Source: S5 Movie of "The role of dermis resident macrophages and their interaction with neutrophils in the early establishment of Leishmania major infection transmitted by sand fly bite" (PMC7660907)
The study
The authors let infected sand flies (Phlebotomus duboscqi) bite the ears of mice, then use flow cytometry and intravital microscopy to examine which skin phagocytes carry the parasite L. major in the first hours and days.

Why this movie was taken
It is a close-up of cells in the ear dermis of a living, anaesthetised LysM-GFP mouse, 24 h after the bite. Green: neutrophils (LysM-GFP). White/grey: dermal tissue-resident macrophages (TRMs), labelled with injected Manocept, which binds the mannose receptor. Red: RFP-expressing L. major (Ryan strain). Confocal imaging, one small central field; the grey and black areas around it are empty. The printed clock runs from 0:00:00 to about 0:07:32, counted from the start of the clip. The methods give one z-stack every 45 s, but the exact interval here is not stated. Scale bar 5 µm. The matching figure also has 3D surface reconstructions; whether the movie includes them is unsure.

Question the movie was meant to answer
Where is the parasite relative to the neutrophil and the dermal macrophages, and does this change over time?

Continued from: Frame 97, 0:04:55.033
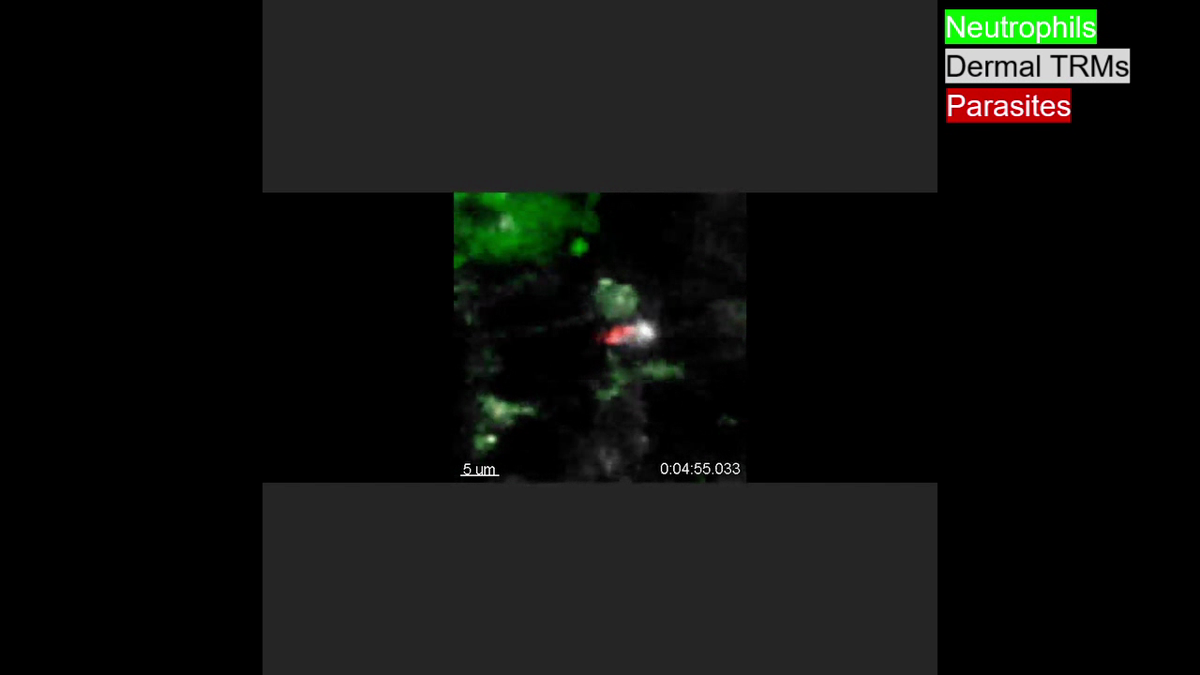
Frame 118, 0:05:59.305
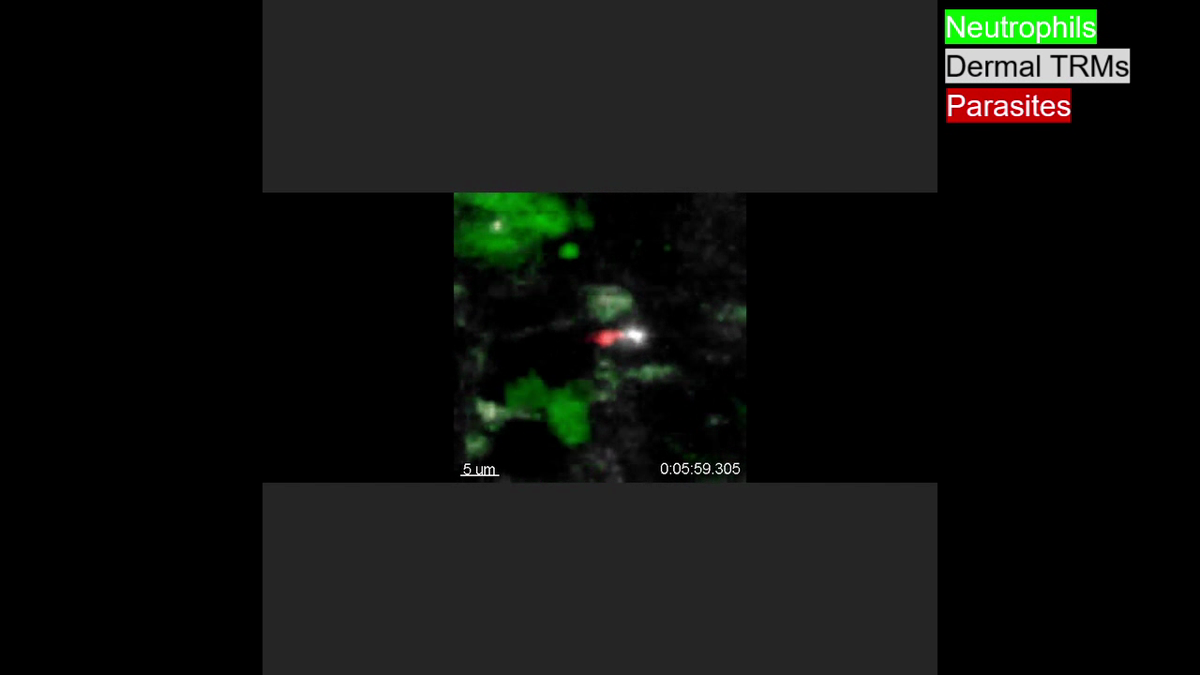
A second LysM-GFP cell, probably a patrolling neutrophil, is now approaching the parasite, which stays with the dermal macrophage. A faint cell first passes on the macrophage's far side at 304–313 s and is gone by 322 s, probably skimming the imaged depth. A brighter one shows only an edge at 332 s, then by 350 s is an elongated body about 13 µm long. By 359 s it has bunched into two lobes joined by a narrow waist, perhaps while squeezing past matrix fibres, though two touching cells are possible. Its nearest edge is then about 6 µm from the parasite, so there is no contact. It could be the returning carrier, but it looks brighter and its identity cannot be traced.

The parasite has now spent more than 3.5 minutes end-on to the Manocept-positive patch. The patch shrinks slightly by 359 s without enclosing it, and the parasite's far end stays uncovered. This supports lasting attachment or trapping, while engulfment remains unproven.

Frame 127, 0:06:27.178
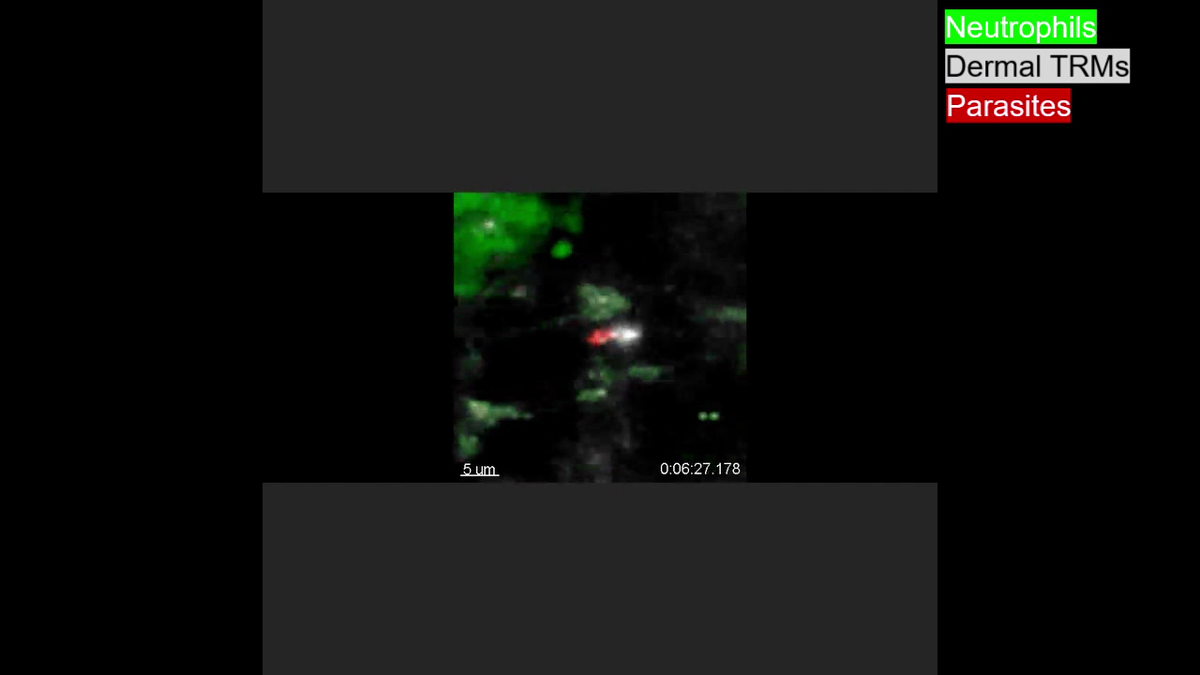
The second LysM-GFP cell bypasses the parasite and heads toward the bright neutrophil group. By 369 s its two lobes have become one body about 15 µm long, favouring a single cell squeezing through the matrix over two touching cells. By 378 s it borders the group as a fainter, ragged shape, its GFP down by about a third. By 387 s it is no longer separate, and the group reaches about 4 µm further along the field's edge. The group gains much less GFP area than the cell had, so the cell probably passed largely out of the imaged depth, perhaps while joining the group. In injured tissues, neutrophils recruit one another into clusters with leukotriene B4 (PMC7372224), which might explain its course; an existing path through the dermis could too.

The cell stays about 7–8 µm from the parasite before it reaches the group, so it makes no visible attempt at capture. The parasite has now been beside the macrophage for over four minutes. The bright Manocept-positive patch stays about as small as it was at 359 s and does not enclose it.

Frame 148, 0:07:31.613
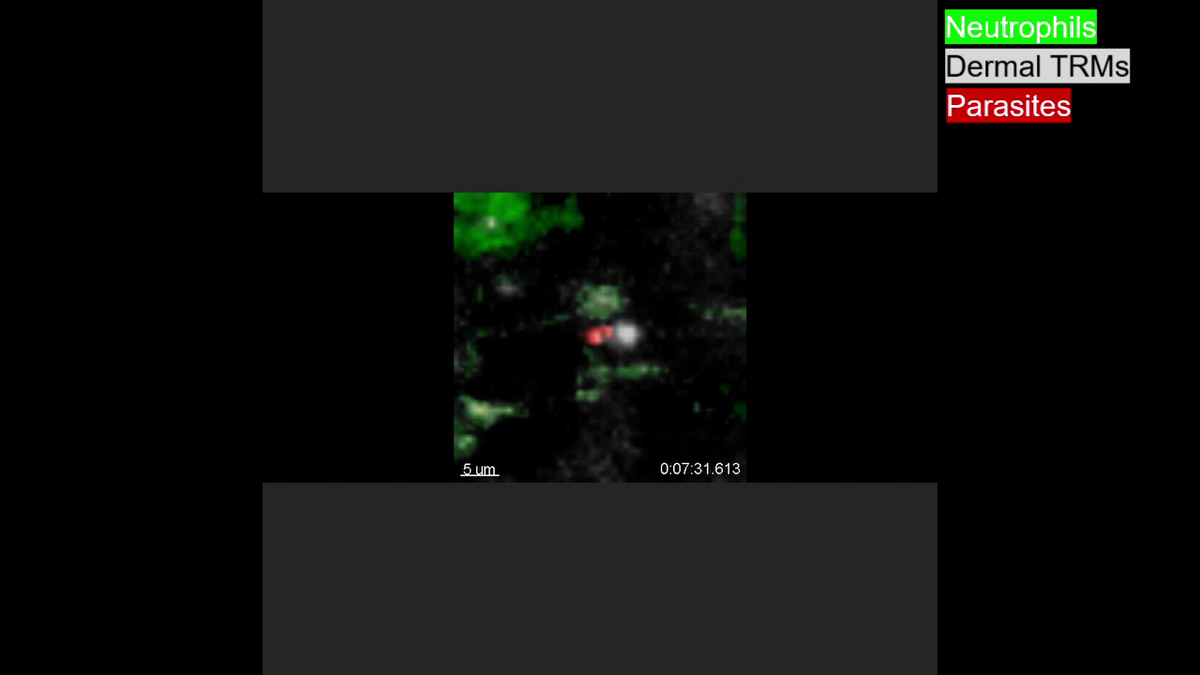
The parasite ends the clip still attached to, within, or trapped beside the dermal macrophage, more than five minutes after its LysM-GFP carrier disappeared. Over those minutes the tissue drifts several micrometres and the parasite keeps its place relative to fixed structures to within about 1 µm. Its RFP signal varies between about 3.5 and 4.5 µm and looks hooked or two-lobed from time to time after 406 s, which slight rotation or partial overlap with the patch could explain; the lobes do not show division. The patch is rounder and dimmer by 443–452 s, and the diffuse Manocept signal nearby is dim too, so the label may be fading or drifting out of depth rather than the cell changing. The weak signal that flanked the parasite is now faint, and no closed Manocept cup is visible.

The bright neutrophil group pulls in about 4 µm by 396 s, and the second small GFP body beside it is gone at the same time. Its growth in my last note was therefore temporary and is weak evidence that the second cell joined it. Another LysM-GFP edge appears at the far side of the field but stays distant.

Overall, the shared movement, separation and lasting contact fit handover from a probable neutrophil to a macrophage, a route reported for these dermal macrophages (PMC11542019). The macrophage does not visibly engulf the parasite or its carrier, so internalisation and parasite survival remain unresolved.

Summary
Skin phagocytes meet *L. major* at a bite site in two ways: motile LysM-GFP cells sweep through the dermis, while resident macrophages stay in place and sample what reaches them. At 0:00 a GFP-positive cell, probably a neutrophil, carries one parasite at its rim. Until about 1:32 the cell extends and withdraws competing protrusions, probably actin-driven, and the parasite follows each reversal. Between 1:41 and 1:51 the carrier squeezes past the macrophage and brings the parasite to the bright Manocept-positive patch. By 2:18 nearly all carrier GFP has gone from the imaged volume, although the tissue stays in focus, and the parasite remains. It then abuts the patch until 7:32 and drifts with the surrounding tissue, keeping its place to within about 1 µm. Weaker Manocept signal borders it on both sides for the first minutes and later fades. A second LysM-GFP cell approaches to about 6 µm around 5:59 and passes by without contact, while the bright neutrophil group extends and withdraws lobes. The sequence fits handover of a parasite from carrier to macrophage, but no closed Manocept cup is seen, so engulfment is unproven.

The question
The movie answers this partly. The parasite's position clearly changes: it is with the LysM-GFP cell at 0:00 and 1:04, reaches the macrophage around 1:51, and lies beside the bright Manocept-positive patch without carrier GFP at 2:18, 4:55 and 7:32. Shared movement before separation argues against chance overlap, and more than five minutes beside the patch favours a stable association. Dermal macrophages are reported to acquire *L. major* both by transfer from parasitised neutrophils and by efferocytosis of them (PMC11542019). This clip looks like the first: in the authors' companion clip of efferocytosis, a GFP cell and its parasite end up together inside a macrophage nearly 20 µm wide, whereas here the GFP disappears and the parasite stays. The movie does not show whether the parasite was inside the carrier, whether the macrophage binds or contains it, or whether matrix holds it there. Depth is unresolved, Manocept may not outline the whole macrophage, and this is one parasite in one field.

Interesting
First, the carrier was still changing shape vigorously shortly before separation and showed no clear fragmentation. The parasite may therefore have been released by, or pulled off, a living cell, rather than taken up inside a dying one. Confidence is low to moderate; faster imaging with membrane and cell-death dyes would test it.

Second, the carrier is about half as bright as the brightest cell in the neutrophil group, but other GFP in that group is as dim as the carrier, and the group itself dims by 2:36. The carrier could be a monocyte, a neutrophil with less GFP or a cell at another depth, so brightness says little. Confidence is low; Ly6G labelling with a CCR2 reporter would separate the cell types.

Third, the parasite touches one compact Manocept-positive patch, only about 3–5 µm across, for over five minutes, yet lies in a wider area of dim Manocept signal that was there before it arrived. In the efferocytosis clip a similar bright patch sits inside a much larger, dimmer Manocept-positive cell. The patch here may likewise be a Manocept-loaded compartment of a larger macrophage, so the parasite could already be in a fold or inside it. Confidence is moderate to good that the patch is not the whole cell, low that the parasite is inside; a macrophage membrane reporter and a lysosomal dye, followed by electron microscopy, would show this.

